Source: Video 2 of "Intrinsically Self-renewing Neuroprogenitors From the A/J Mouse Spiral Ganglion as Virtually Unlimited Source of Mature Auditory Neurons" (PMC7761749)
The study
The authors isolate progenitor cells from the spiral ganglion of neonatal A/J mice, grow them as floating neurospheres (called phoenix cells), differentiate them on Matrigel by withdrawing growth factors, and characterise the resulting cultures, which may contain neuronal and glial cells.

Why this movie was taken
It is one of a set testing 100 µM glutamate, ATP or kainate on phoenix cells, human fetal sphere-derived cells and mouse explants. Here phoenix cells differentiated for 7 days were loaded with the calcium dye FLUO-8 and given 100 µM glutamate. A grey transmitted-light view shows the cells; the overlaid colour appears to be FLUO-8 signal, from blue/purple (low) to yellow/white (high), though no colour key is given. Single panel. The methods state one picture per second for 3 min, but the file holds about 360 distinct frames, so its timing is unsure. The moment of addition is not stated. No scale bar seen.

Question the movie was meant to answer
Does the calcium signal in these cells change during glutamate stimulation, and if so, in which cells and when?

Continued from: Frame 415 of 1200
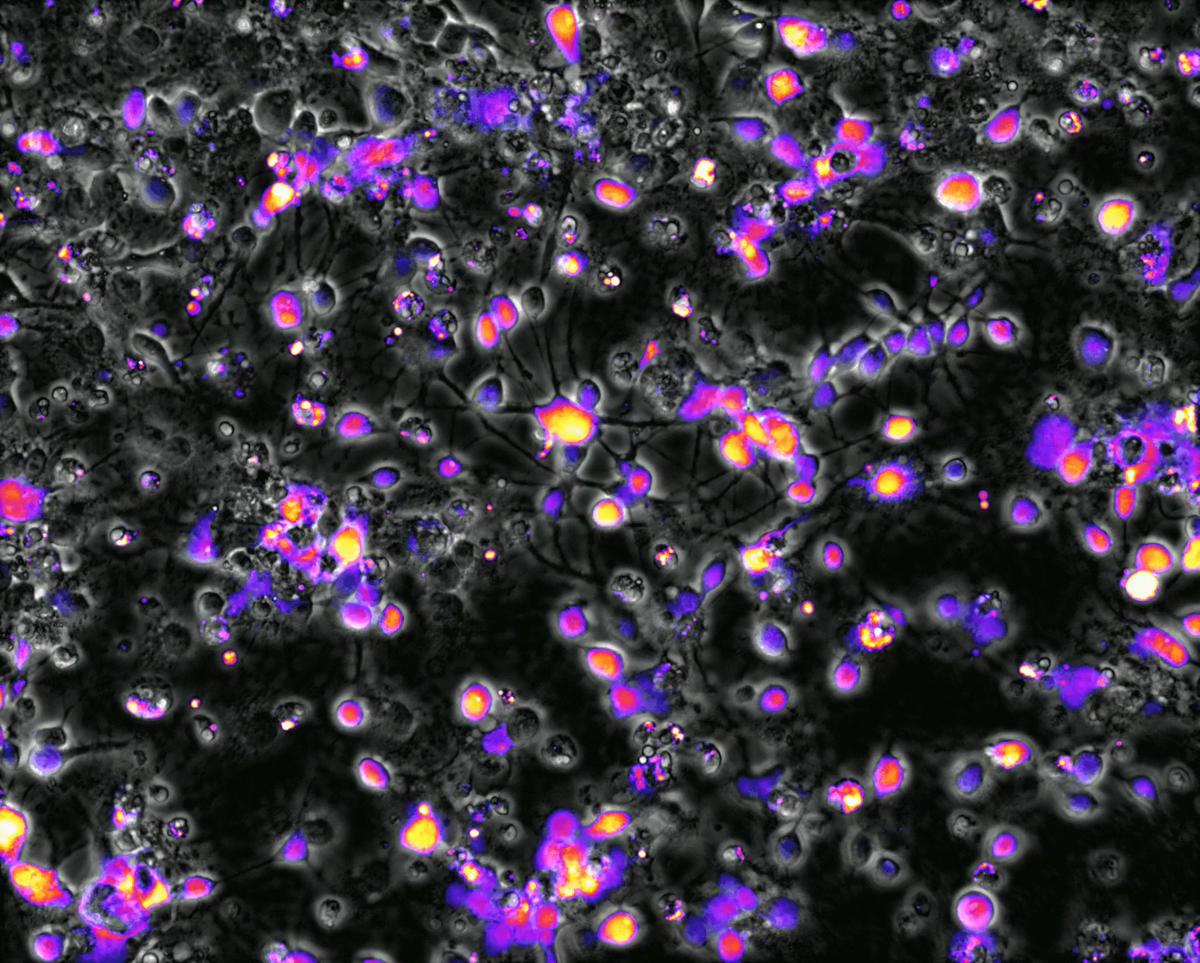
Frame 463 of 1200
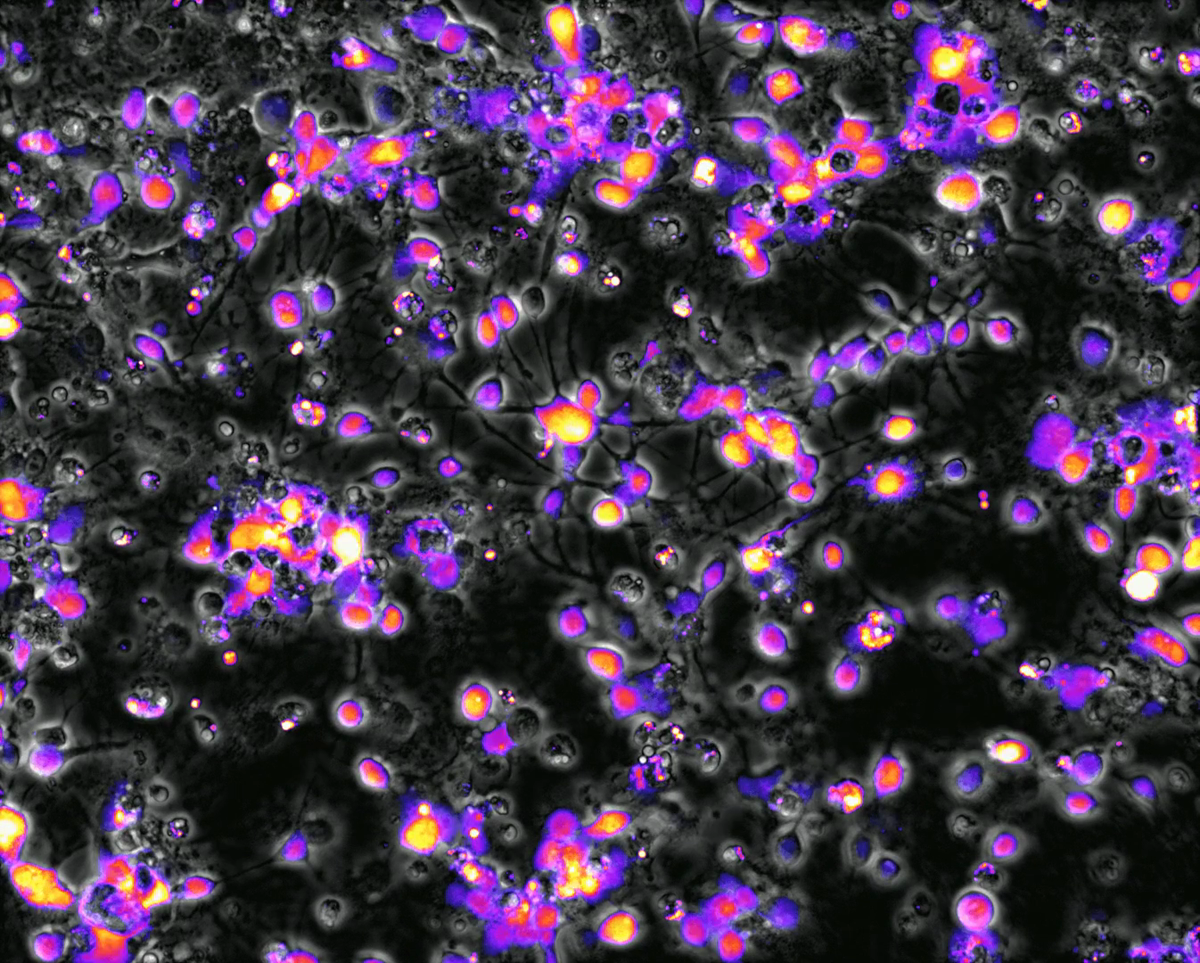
The calcium response now recruits the upper and left parts of the culture, which had lagged behind the right, lower and central cells. Between two successive pictures, clusters along the top and left brighten, bringing the active share from about half to three quarters of the cells that respond. Most earlier responders are still climbing. Over three pictures the newly active cells lie progressively farther up and left, which strengthens the idea of glutamate arriving across the dish. A neighbour-to-neighbour wave fits less well, because separated clusters join in the same step, but a wave that crosses the culture between pictures would look the same.

Within these clusters, compact somata rise along with the broad, thin cells around them. If those flat cells are glia, metabotropic receptors or ATP released locally could bring them in.

Some somata I called dim were simply late: the small one against the hub cell brightens mainly one picture after the hub, so sensitivity or local exposure also differs. The chain of small somata remains only modestly bright. One tiny body above the network dims, but the larger responders show no recovery, suggesting that calcium entry or release still exceeds clearance.

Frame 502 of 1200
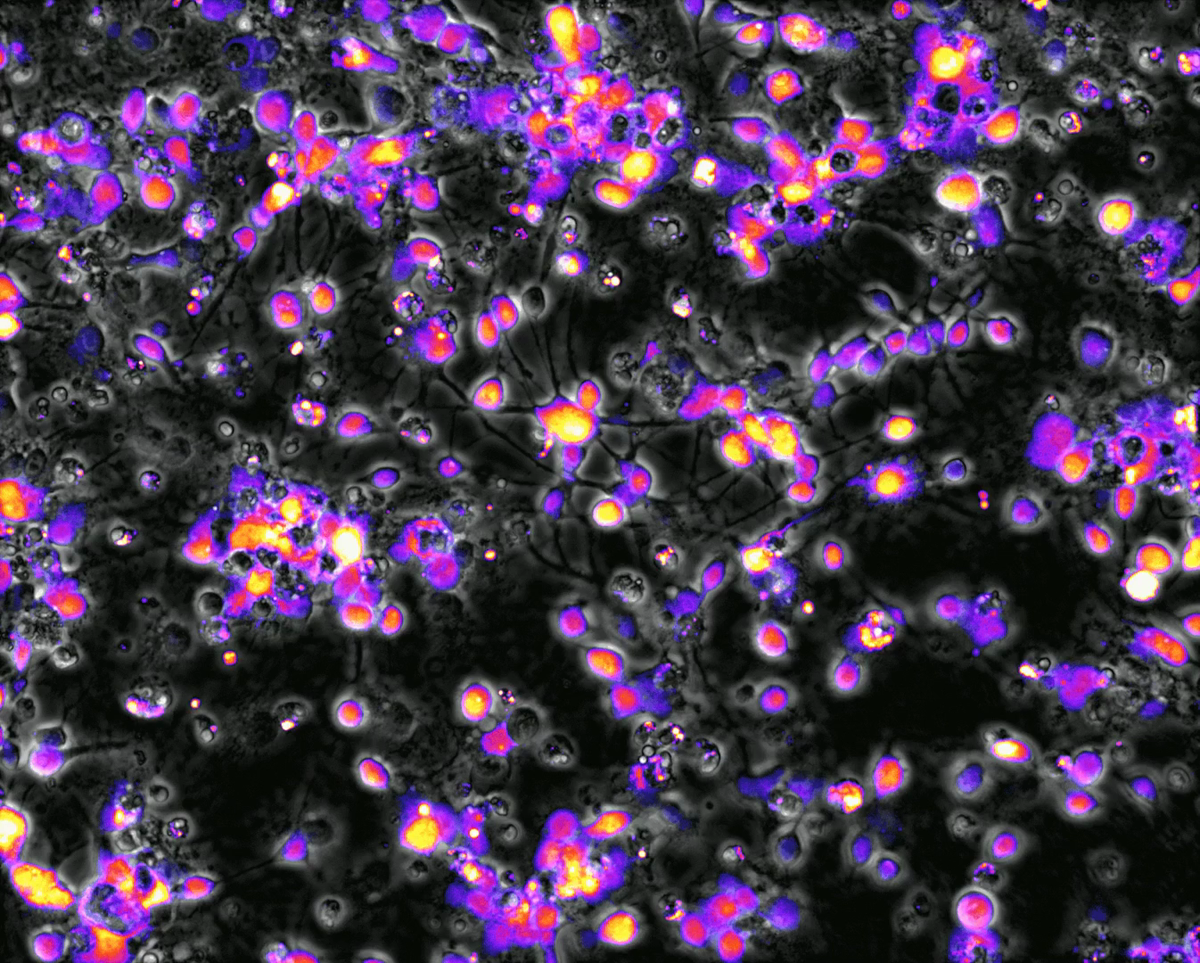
The calcium response is now recruiting late cells, most of them in the upper left and beside the network hub, while the early responders stay high. After another stretch that looks frozen, a dim soma paired with an already active one jumps to match or exceed it, and the soma just left of the hub brightens well after the hub itself. Neighbours this close should meet glutamate almost together, so a front crossing the dish, which I favoured earlier, cannot explain all of the order; cells probably also differ in receptor number or excitability, or are driven by their neighbours.

Broad, thin cells in the upper left also rise, mostly weakly. If they are glia, slower metabotropic release from stores or ATP from active cells could explain their delay.

The early responders' continued elevation across successive steps fits sustained calcium entry or slow clearance, perhaps because glutamate remains present. The process-bearing chain changes little, so responsiveness remains uneven.

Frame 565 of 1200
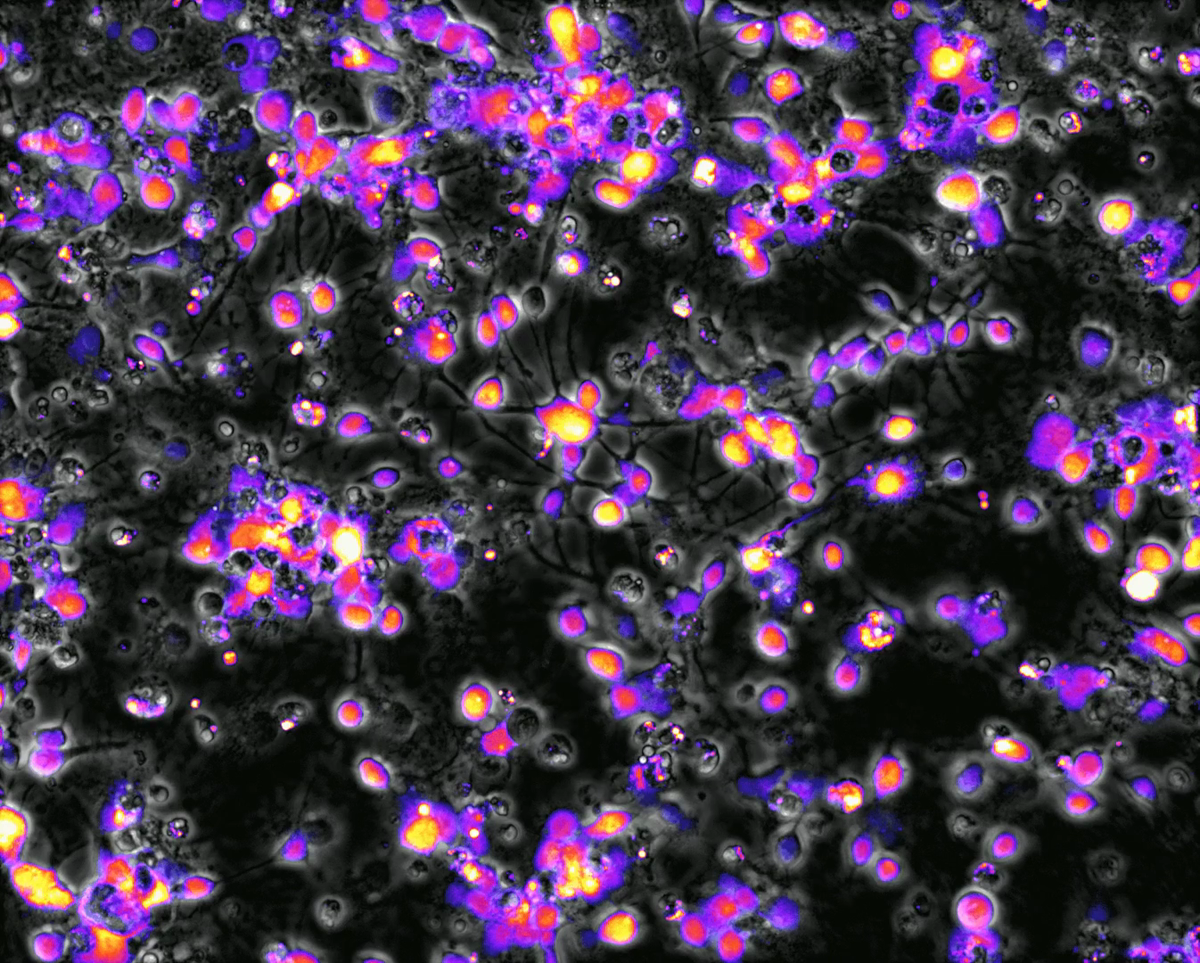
The calcium response is now down to its later cells: most hold or slightly raise the level they had reached, and a small set, mainly in the upper left, joins them. The clearest is a broad cell on the left flank of the large upper cluster, which gained a little in the last interval and gains more in this one's single new picture. A rise spread over successive pictures would fit metabotropic release from stores, or ATP from its active neighbours, though no test here separates these from gradual ionotropic entry.

A flat cell above the left cluster, almost invisible before, becomes faintly labelled without touching a bright soma. That favours a dissolved signal, glutamate or ATP, over direct contact, though thin processes could still connect it. A few scattered cells elsewhere, including one in the lower right, also rise.

The hub shows no decline, so its calcium entry or release probably balances clearance. A cell to the right of the upper cluster, however, is already losing signal, so clearance is beginning to win in some places. The process-bearing chain remains modest, and I see no new swelling.

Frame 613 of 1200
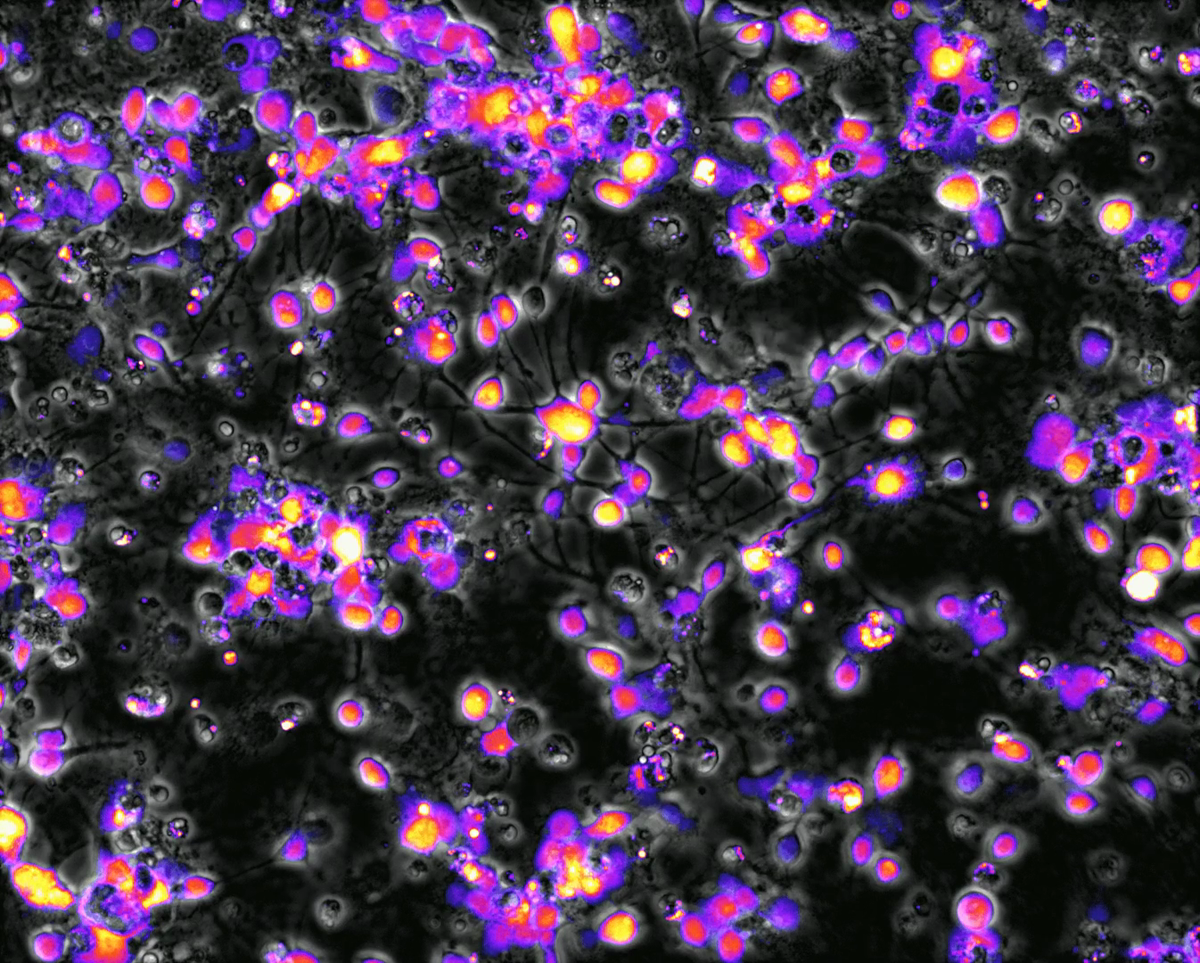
The culture mostly holds its raised calcium, while the left flank of the large upper cluster keeps climbing. The broad cell there takes its third consecutive step up, so this is one long rise and not a second event. Toward the top edge, a broad, thin cell lights up within a single step beside somata that were already bright. The hub and most other cells barely change.

Glutamate sweeping the dish would not readily explain so late a rise confined to neighbouring cells. Local signalling fits better, probably ATP released by active neighbours or, if these flat cells are glia, gap junctions passing a messenger that releases stored calcium. ATP does raise calcium in phoenix cells in the companion recording, but nothing here tests its release, and a shared high threshold for glutamate remains possible.

Recovery is starting in patches: a cell right of the upper cluster, the upper-right cluster and part of the middle-left cluster all lose signal. The lower-right soma that seems to dim is mostly losing the bright fragment that had lain across it.

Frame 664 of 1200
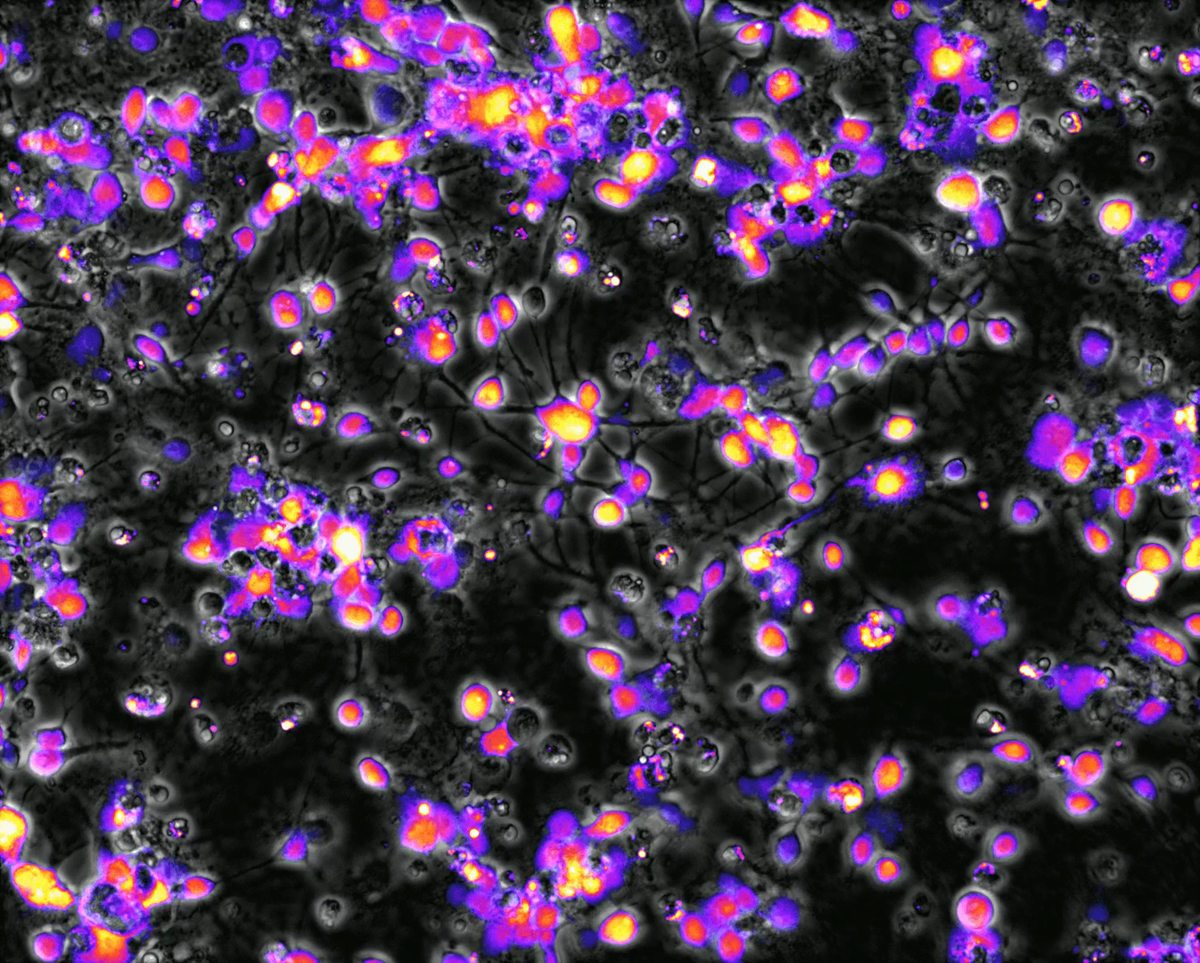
The culture has settled into a raised-calcium plateau overall: few new cells join, and the hub and most early responders hold their level. The early responders have stayed high for six pictures since 401, only five seconds at the stated rate or almost 40 if the recording spans three minutes. The shorter figure could still be one slowly cleared response; the longer would need sustained entry, store release or impaired clearance.

Beneath the steady total, cells go in opposite directions. A bright cell in the lower left-centre and one of the pair left of the hub dim slightly, and the upper-right cluster and the cell right of the upper cluster keep falling together, perhaps through local desensitisation or better clearance. The left flank of the upper cluster instead climbs further, and a small lower-right soma begins a marked late rise. Different balances of entry and removal must therefore coexist within one field.

One soma beside two active cells above the hub remains without FLUO-8 signal, so poor loading could explain its silence as well as missing receptors.

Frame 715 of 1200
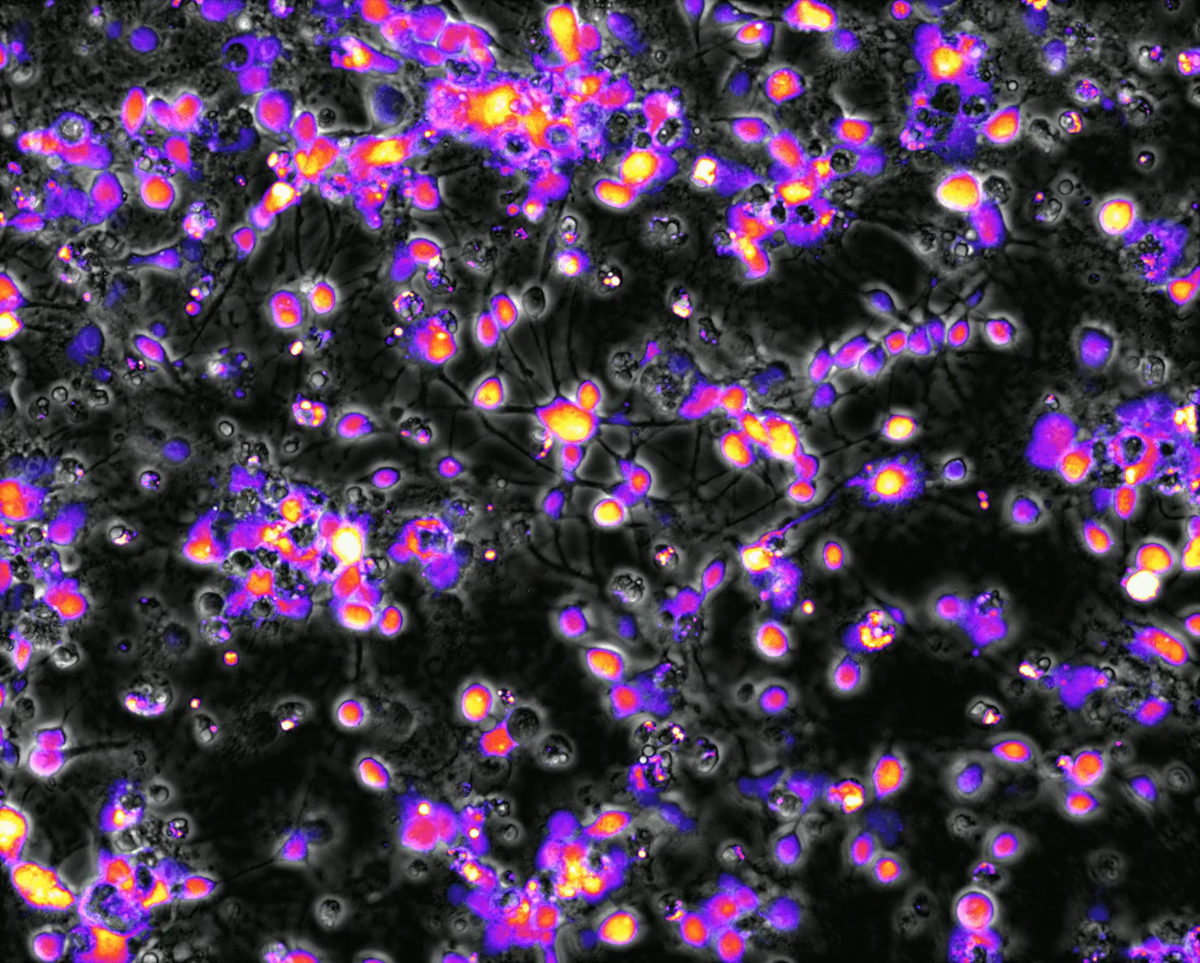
The culture sustains its raised-calcium plateau: the hub, the cells to its right and the large upper cluster hold their FLUO-8 signal. The chain of small somata stays modest, creeping up by only a few percent, so more time in the presumed glutamate is not recruiting it strongly.

One cell in the lower left-centre cluster, already dimmer in the last note, dims further, while most cells around it stay bright. A private cause fits it best: its receptors may be desensitising, or its pumps clearing calcium faster than it enters. Dye leaking from a damaged cell is possible, though its outline does not visibly change. In the upper-right and middle-left clusters, by contrast, adjacent cells fall together, so there a shared influence, such as fading ATP or glutamate around them, or coupling between them, is also possible.

The small lower-right soma keeps rising, so late recruitment continues even as these clusters recover. The upper cluster's left flank is nearly level. I see no general swelling of somata or loss of processes.

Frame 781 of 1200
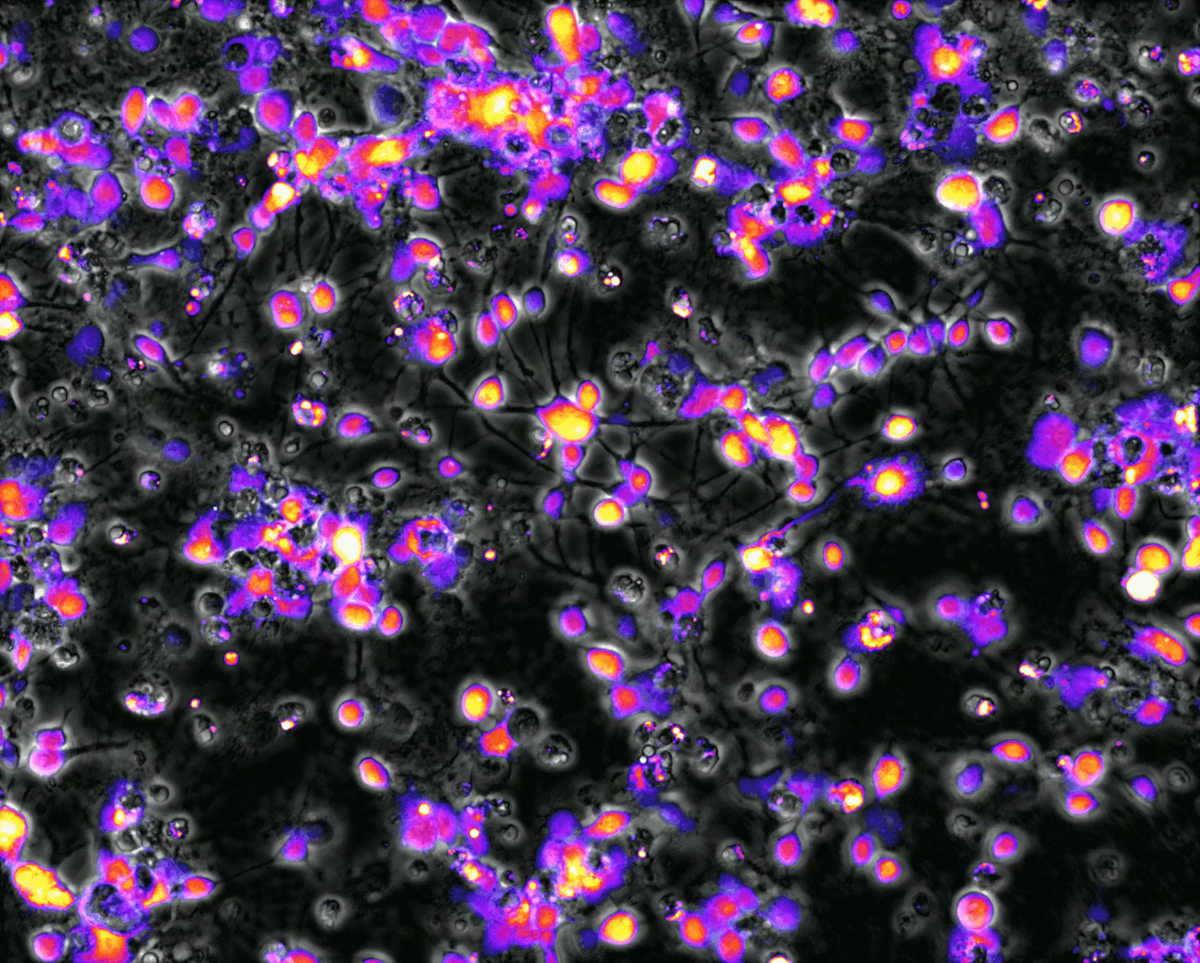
The culture stays on its calcium plateau but gains one very late responder: the oval soma beside two active cells above the hub. Its FLUO-8 signal appears between two successive pictures, at an intermediate level. That corrects my earlier suggestion that poor loading explained its silence: it evidently contains usable dye, and its resting signal probably lay below the display cutoff.

It responds eight pictures after the first cells and seven after its two neighbours, so delayed arrival of glutamate is an unlikely cause. This cell may have few receptors or low excitability, so that depolarisation or store release reached threshold only slowly; ATP or synaptic input from neighbours could also have tipped it over.

The hub, the somata to its right and the process-bearing chain hold steady, so this late recruitment does not spread to them. The upper-right and middle-left clusters go on losing signal, though the culture as a whole does not recover. The spiky-edged cell's halo is also a little wider and brighter, so it no longer looks wholly unresponsive.

